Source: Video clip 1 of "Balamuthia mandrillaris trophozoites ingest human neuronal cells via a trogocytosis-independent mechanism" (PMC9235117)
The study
The authors coculture trophozoites (the vegetative stage) of a clinical isolate of the free-living amoeba Balamuthia mandrillaris, which can infect the human brain, with the human neuroblastoma line SH-SY5Y. They use light, confocal and holotomographic microscopy to study how the amoebae and human cells interact.

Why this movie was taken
It is part of the basic description of the coculture. Trophozoites were added to a 2D layer of SH-SY5Y cells on culture plastic and imaged live with an inverted phase contrast microscope. No drug treatment or fluorescent marker is mentioned for this clip, so there is no colour code; the two cell types can only be told apart by shape and behaviour. The paper describes SH-SY5Y cells cultured alone as neuroblast-like with a few short neurite-like projections. The file opens with an animated blue title card, followed by a single-panel view with black side borders. Time after adding the amoebae, frame interval, magnification and scale are not stated for this clip.

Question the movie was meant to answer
How do the trophozoites behave in culture with living human cells?

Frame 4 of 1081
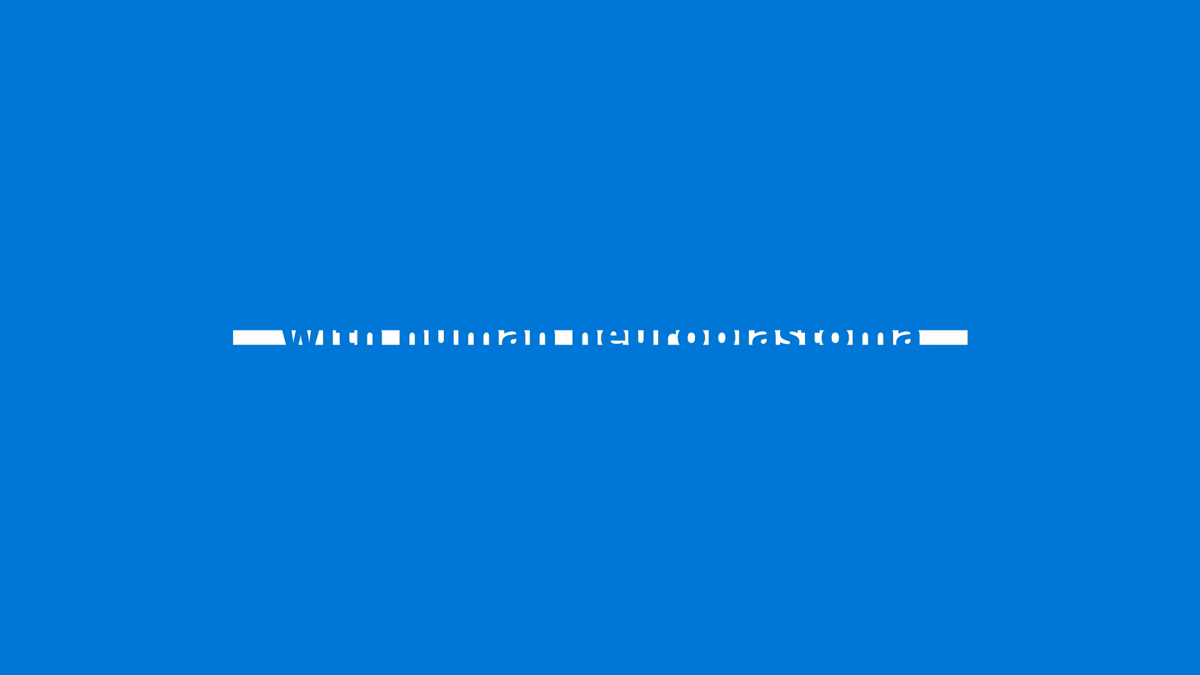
Two very different cells share this culture: Balamuthia mandrillaris, a free-living amoeba that can cause a usually fatal encephalitis, and SH-SY5Y, a human neuroblastoma line standing in for neuronal cells. From other work, Balamuthia trophozoites are large, often branched cells that crawl on actin-driven pseudopodia. They feed poorly on bacteria but do well on other amoebae and mammalian cells, which they damage by contact, by secreted enzymes and by taking in cell material. SH-SY5Y cells adhere to the plastic through integrin-based contacts, stay mostly in place and extend short neurite-like processes held up by microtubules and actin.

The experiment asks what a trophozoite does when it meets living human cells: whether it crawls over or between them, probes them, stays attached, pulls them off the plastic or feeds on them, and whether the human cells retract, round up or lyse. With no marker, amoebae will have to be recognised by their changing outline and locomotion, and phase contrast alone may not separate cells lying beneath an amoeba from cells inside it.

The state of the coculture is still unknown, because this frame holds only the opening title, with "with human neuroblastoma" partly revealed, and no cells.

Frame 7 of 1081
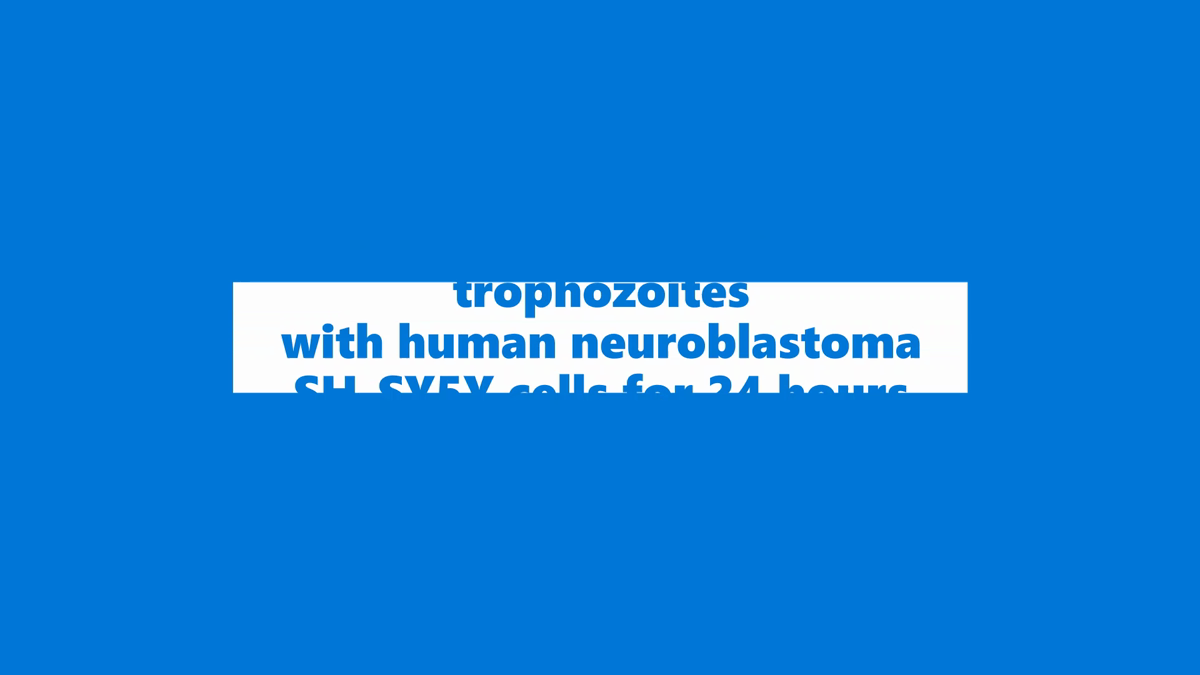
The coculture itself is still out of sight, but the title now adds a time, reading "trophozoites with human neuroblastoma SH-SY5Y cells for 24 hours". The partly revealed wording does not settle whether the movie spans those 24 hours or begins after them.

The difference matters for reading the cells. A day is ample time for amoebae to settle, crawl and meet many human cells, and in other Balamuthia cocultures mammalian monolayers are often damaged within about one to a few days. If filming starts after 24 hours, rounded cells or gaps in the first live frames could be the result of earlier contact, although SH-SY5Y also grows in uneven clumps and rounds up to divide. If filming covers the whole period, the early frames should serve as a baseline, and loss of human cells could be matched to particular amoeba contacts.

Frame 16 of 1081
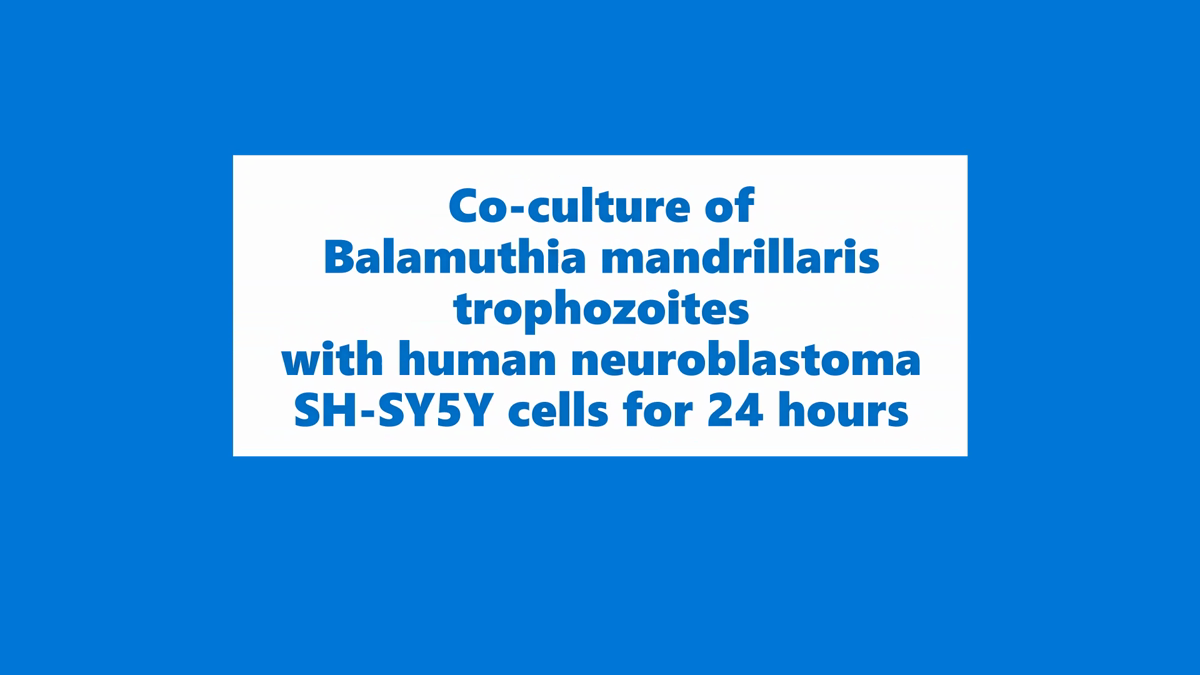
The amoebae and human cells have not yet appeared, so nothing can be said about their behaviour over this interval. The title is now complete, "Co-culture of Balamuthia mandrillaris trophozoites with human neuroblastoma SH-SY5Y cells for 24 hours", and it confirms that the amoebae were introduced as trophozoites, the crawling and feeding stage, rather than as dormant, walled cysts.

The full wording gives the coculture's duration but still not when filming began within it. The cells themselves may help settle this. SH-SY5Y cells that are mostly flat, with intact neurites, would fit an early stage or weak damage, while widespread rounding, debris and bare plastic would fit prolonged attack, though neither would prove the timing. Trophozoites that keep extending pseudopodia would show that they remain active among the human cells; rounded, motionless ones could be stressed or encysting.

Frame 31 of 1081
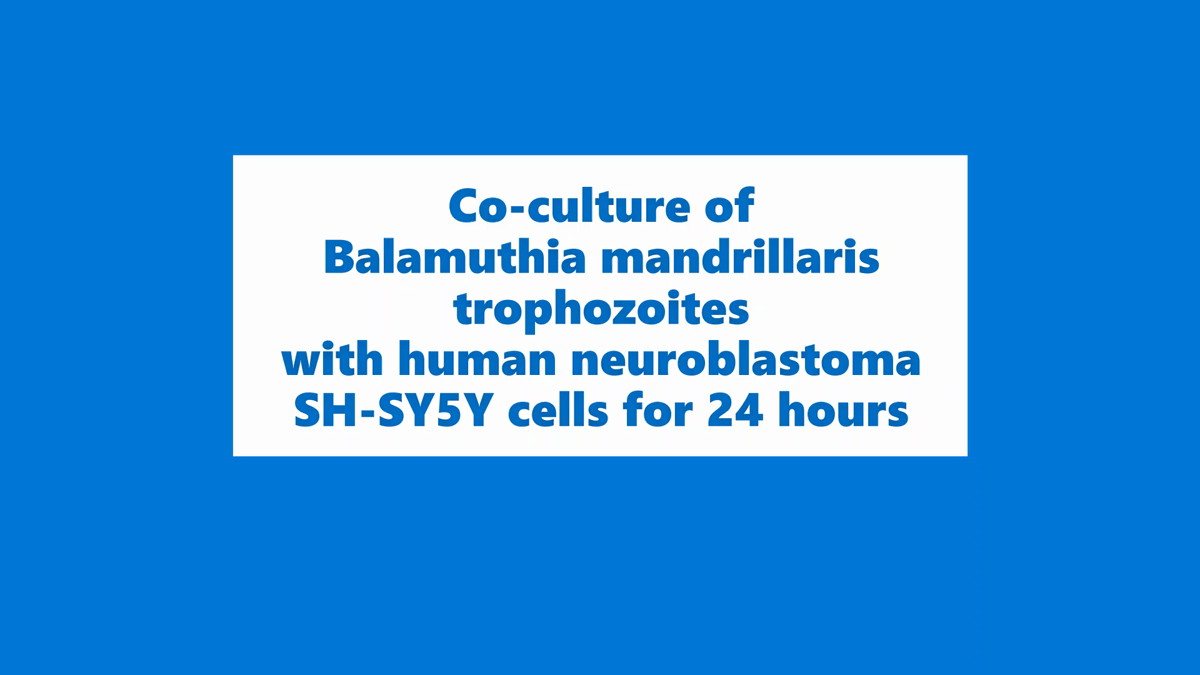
The amoebae and human cells are still out of view: the completed title has simply stayed on screen since the last note, so this interval carries no evidence about crawling, contact or damage. It also tells us nothing about elapsed culture time, because the title frames were added in editing and were not recorded from the dish. The open question of whether filming ran through the 24 hours or began after them therefore stands, and the first live frame will be the earliest point at which the state of the SH-SY5Y layer and the activity of the trophozoites can be judged.

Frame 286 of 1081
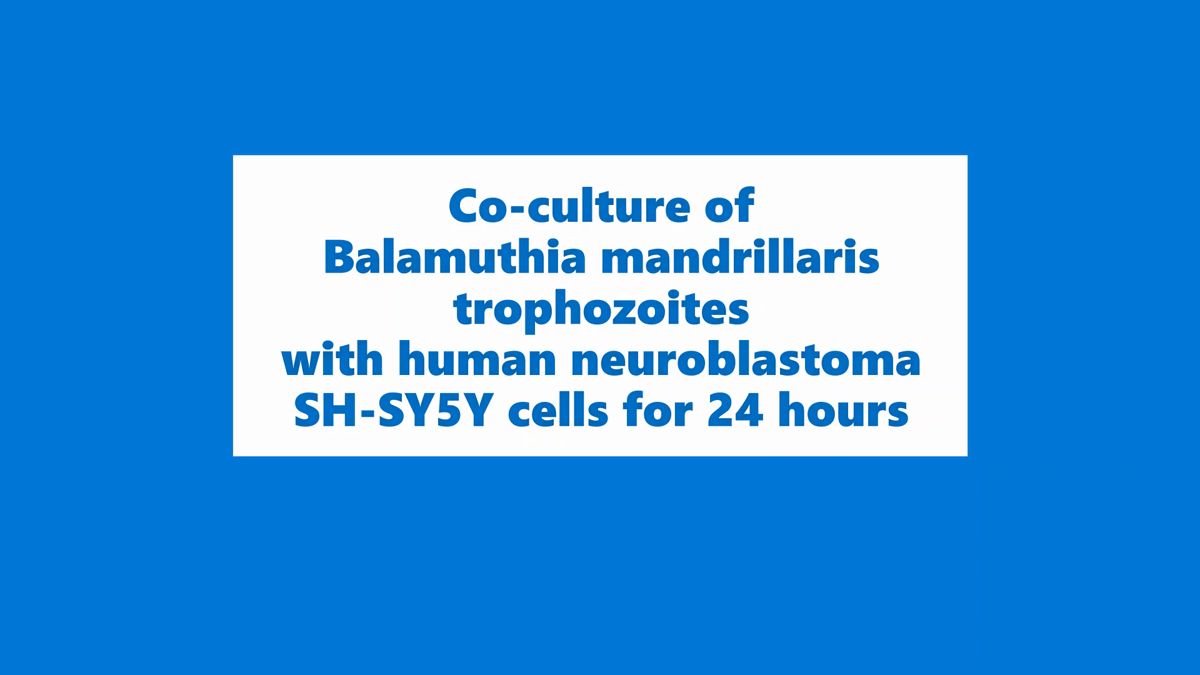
The trophozoites and SH-SY5Y cells have still not been shown: the same title is on screen at frame 286 as at frame 31, so this interval gives no evidence of crawling, contact or damage to the human cells. Its length says nothing about how long the two cell types have been together.

More than a quarter of the clip has now gone by, so the live recording can fill at most the remaining frames or so. That limits what can be learned only if the frame interval is short. Amoeboid crawling and pseudopod extension can be followed over minutes, whereas loss of a human cell layer in other Balamuthia cocultures takes many hours. Without a stated interval, the pace of the amoebae relative to the mostly stationary human cells will be the best rough guide to whether the recording captures brief encounters or the slow course of damage.

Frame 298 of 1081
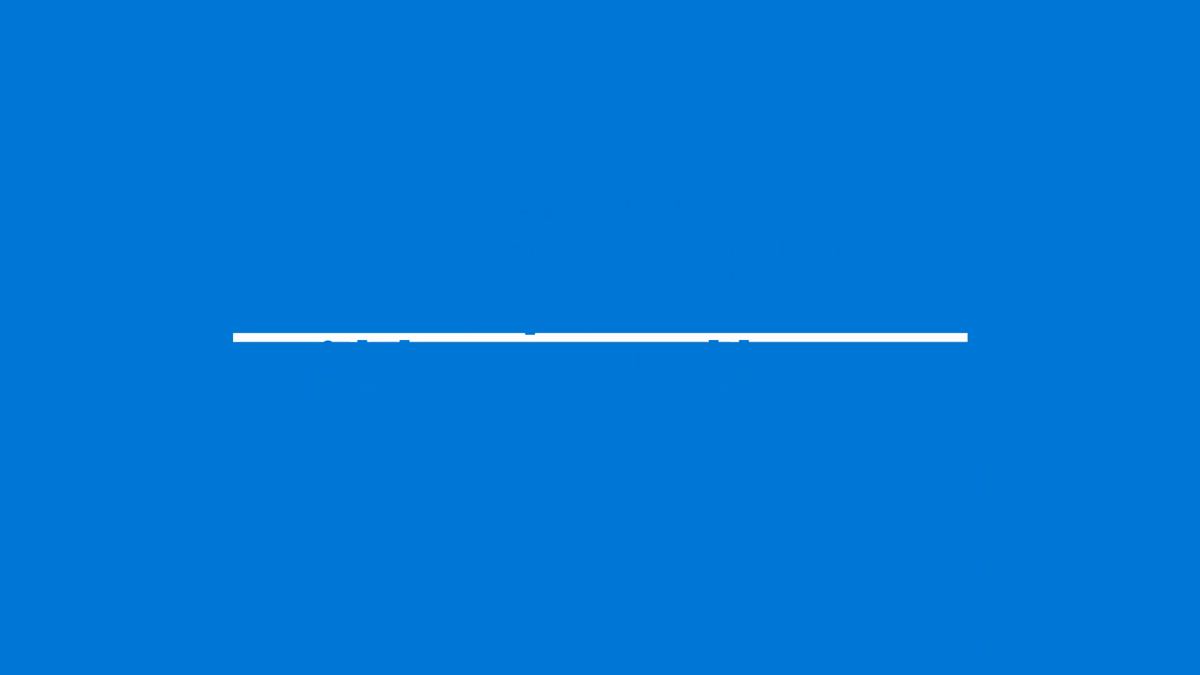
The trophozoites and SH-SY5Y cells are still not in view. The title card is closing to a thin strip, an editing transition that carries no information about the dish, so nothing can yet be said about crawling, contact or damage.

Live recording probably follows soon. When it does, the first cells to appear may already have shared the dish for many hours, so a trophozoite touching a human cell in the opening frame would not show how that contact began. Only contacts made and broken on screen can show whether an amoeba probes a cell and moves on, or stays attached and pulls at it.

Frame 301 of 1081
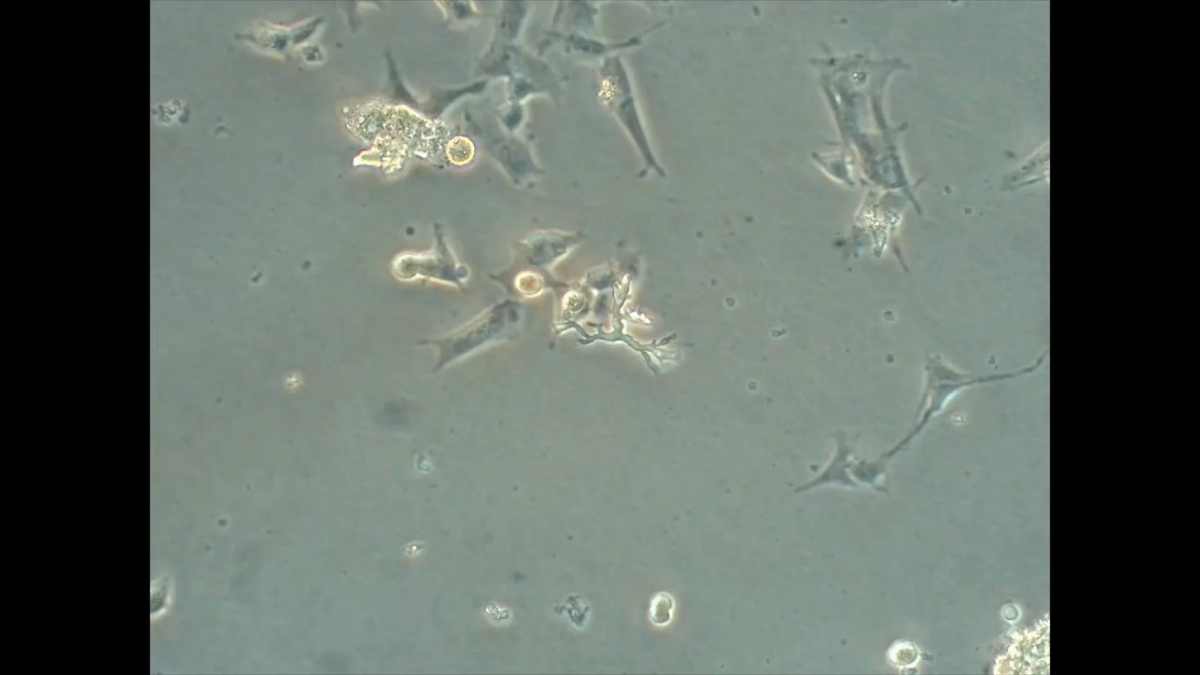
The coculture comes into view with many SH-SY5Y cells still attached. They lie flat and phase-dark, spindle-shaped or triangular, and some keep thin processes. One cell on the sparse side sends a long neurite past its neighbours and another toward a small pair of cells, so adhesion and cytoskeleton are intact there.

The best trophozoite candidate is the refractile, antler-like branched body pressed against a central group of human cells. Such branching fits Balamuthia pseudopodia and is unlike the straight, tapering neurites, but only movement can confirm it. The coarse granular masses touching other human cells could be amoebae, dying cells or clumped debris.

Bright round cells, some beside flat ones, may be detaching, dying or dividing SH-SY5Y, or rounded amoebae. Much of the plastic is bare, which would fit cell loss during coculture but equally sparse seeding. One still view cannot show that the amoebae caused it, nor settle when filming began.

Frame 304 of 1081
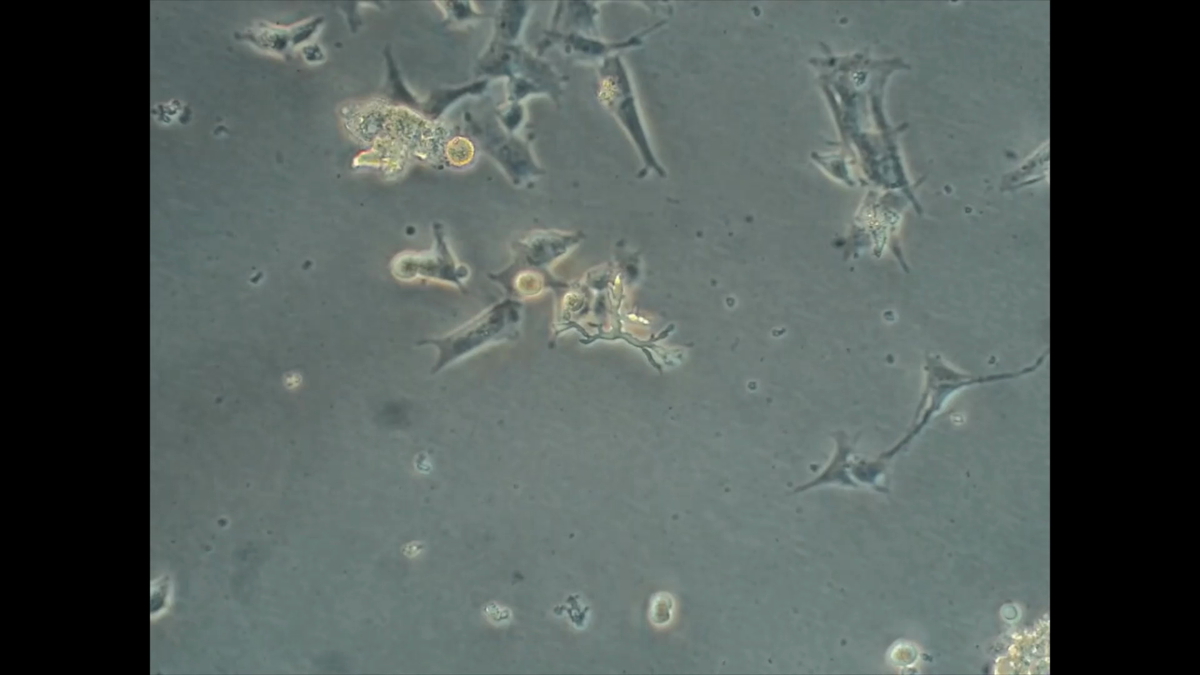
The SH-SY5Y cells hold their shape and place over these three frames: flat cells, neurites and the small linked pair keep the same outlines, so nothing here shows retraction, detachment or lysis. Their adhesions are evidently stable on this short timescale.

The antler-like body stays pressed against the central human cells. Its outermost branches, which reach over bare plastic beside a thin, fan-like edge, look slightly rearranged, while its base does not travel. That would fit pseudopod tips being remodelled by actin while the amoeba stays anchored, but the illumination also dims across the whole field, altering edge contrast, so I treat it as a hint and not proof of movement.

The large granular mass touching the upper human cells likewise shows only a faint change at its free margin and a clearer vesicle-like space inside. A vacuolated trophozoite could look like this, as could a dying cell clump; sustained shape change would separate them.

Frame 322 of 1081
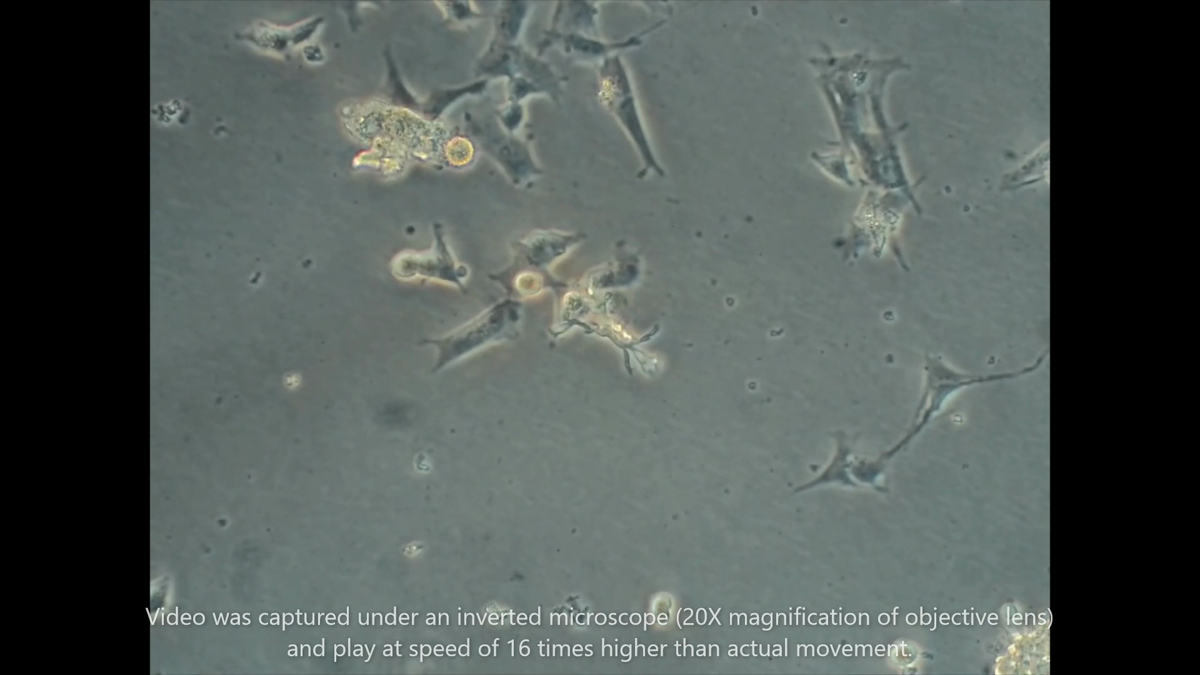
The branched body is a crawling trophozoite: it remodels its pseudopodia while the human cells around it hold still. Its upright arm draws back from the upper cell of the central group, leaving that dark cell more clearly exposed. The long, antler-like branches shorten and merge into a more compact body, while the thin fan at the outer end persists and reshapes over bare plastic. This strengthens the earlier hint of pseudopod movement. Probably, actin assembly maintains the fan while actomyosin contraction withdraws the side branches and shifts cytoplasm toward it, though the rear still touches the human cells.

The exposed cell and its neighbours show no clear rounding or lysis, so contact has not caused visible damage on this timescale.

The new caption gives playback at 16 times real speed. At ordinary video rates this interval is about ten seconds and the remaining clip several minutes, so the recording cannot span the 24 hours; it is most likely a brief sample taken around then.

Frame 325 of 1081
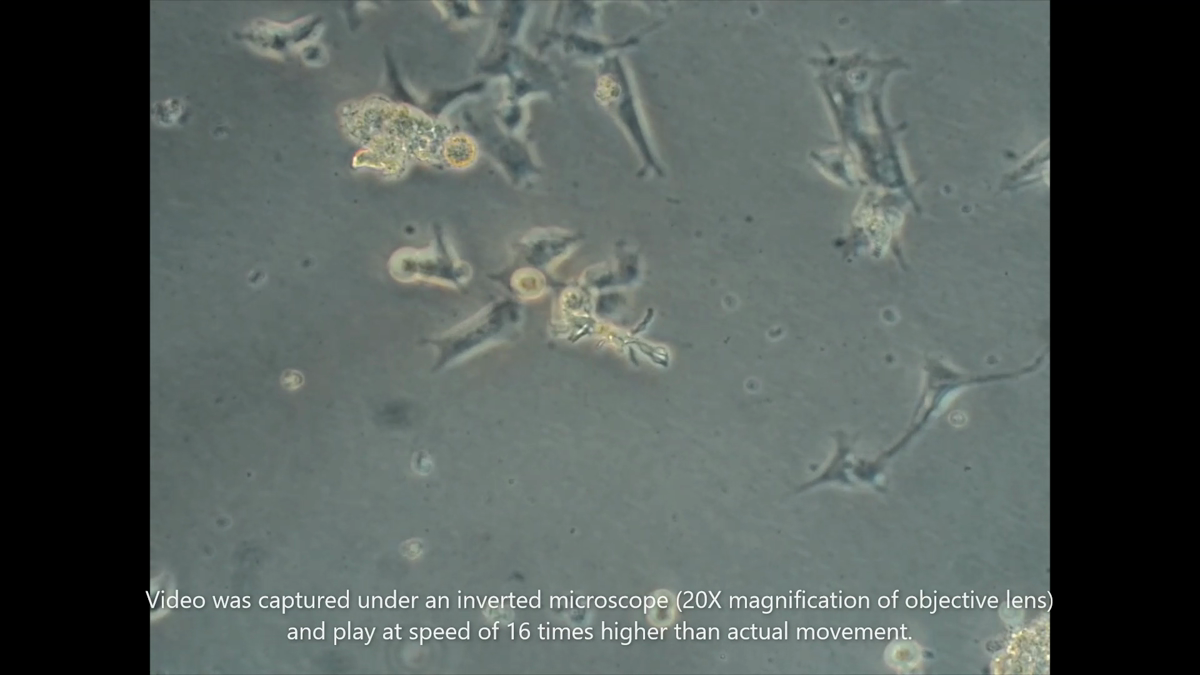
The trophozoite continues to remodel its pseudopodia, narrowing its body and replacing the broad fan with slender, forked branches over bare plastic. Most of this happens at the start of the interval, and afterwards the branch tips make smaller adjustments while the rear stays against the central human cells. The antler-like form is therefore reversible: the earlier compaction was one phase of a cycle. Actin assembly probably drives each new projection and actomyosin contraction withdraws others, letting the amoeba search in several directions without leaving its contact.

As its body thins, it uncovers more of the dark neighbouring cell and a round, granular body at its rear. That body could be a rounded human cell, or part of the amoeba itself; ingestion cannot be inferred from this view.

The flat SH-SY5Y cells and neurites keep their positions. A focus shift strengthens the halos of round cells and debris, so their brighter, larger look is not evidence of swelling or death.

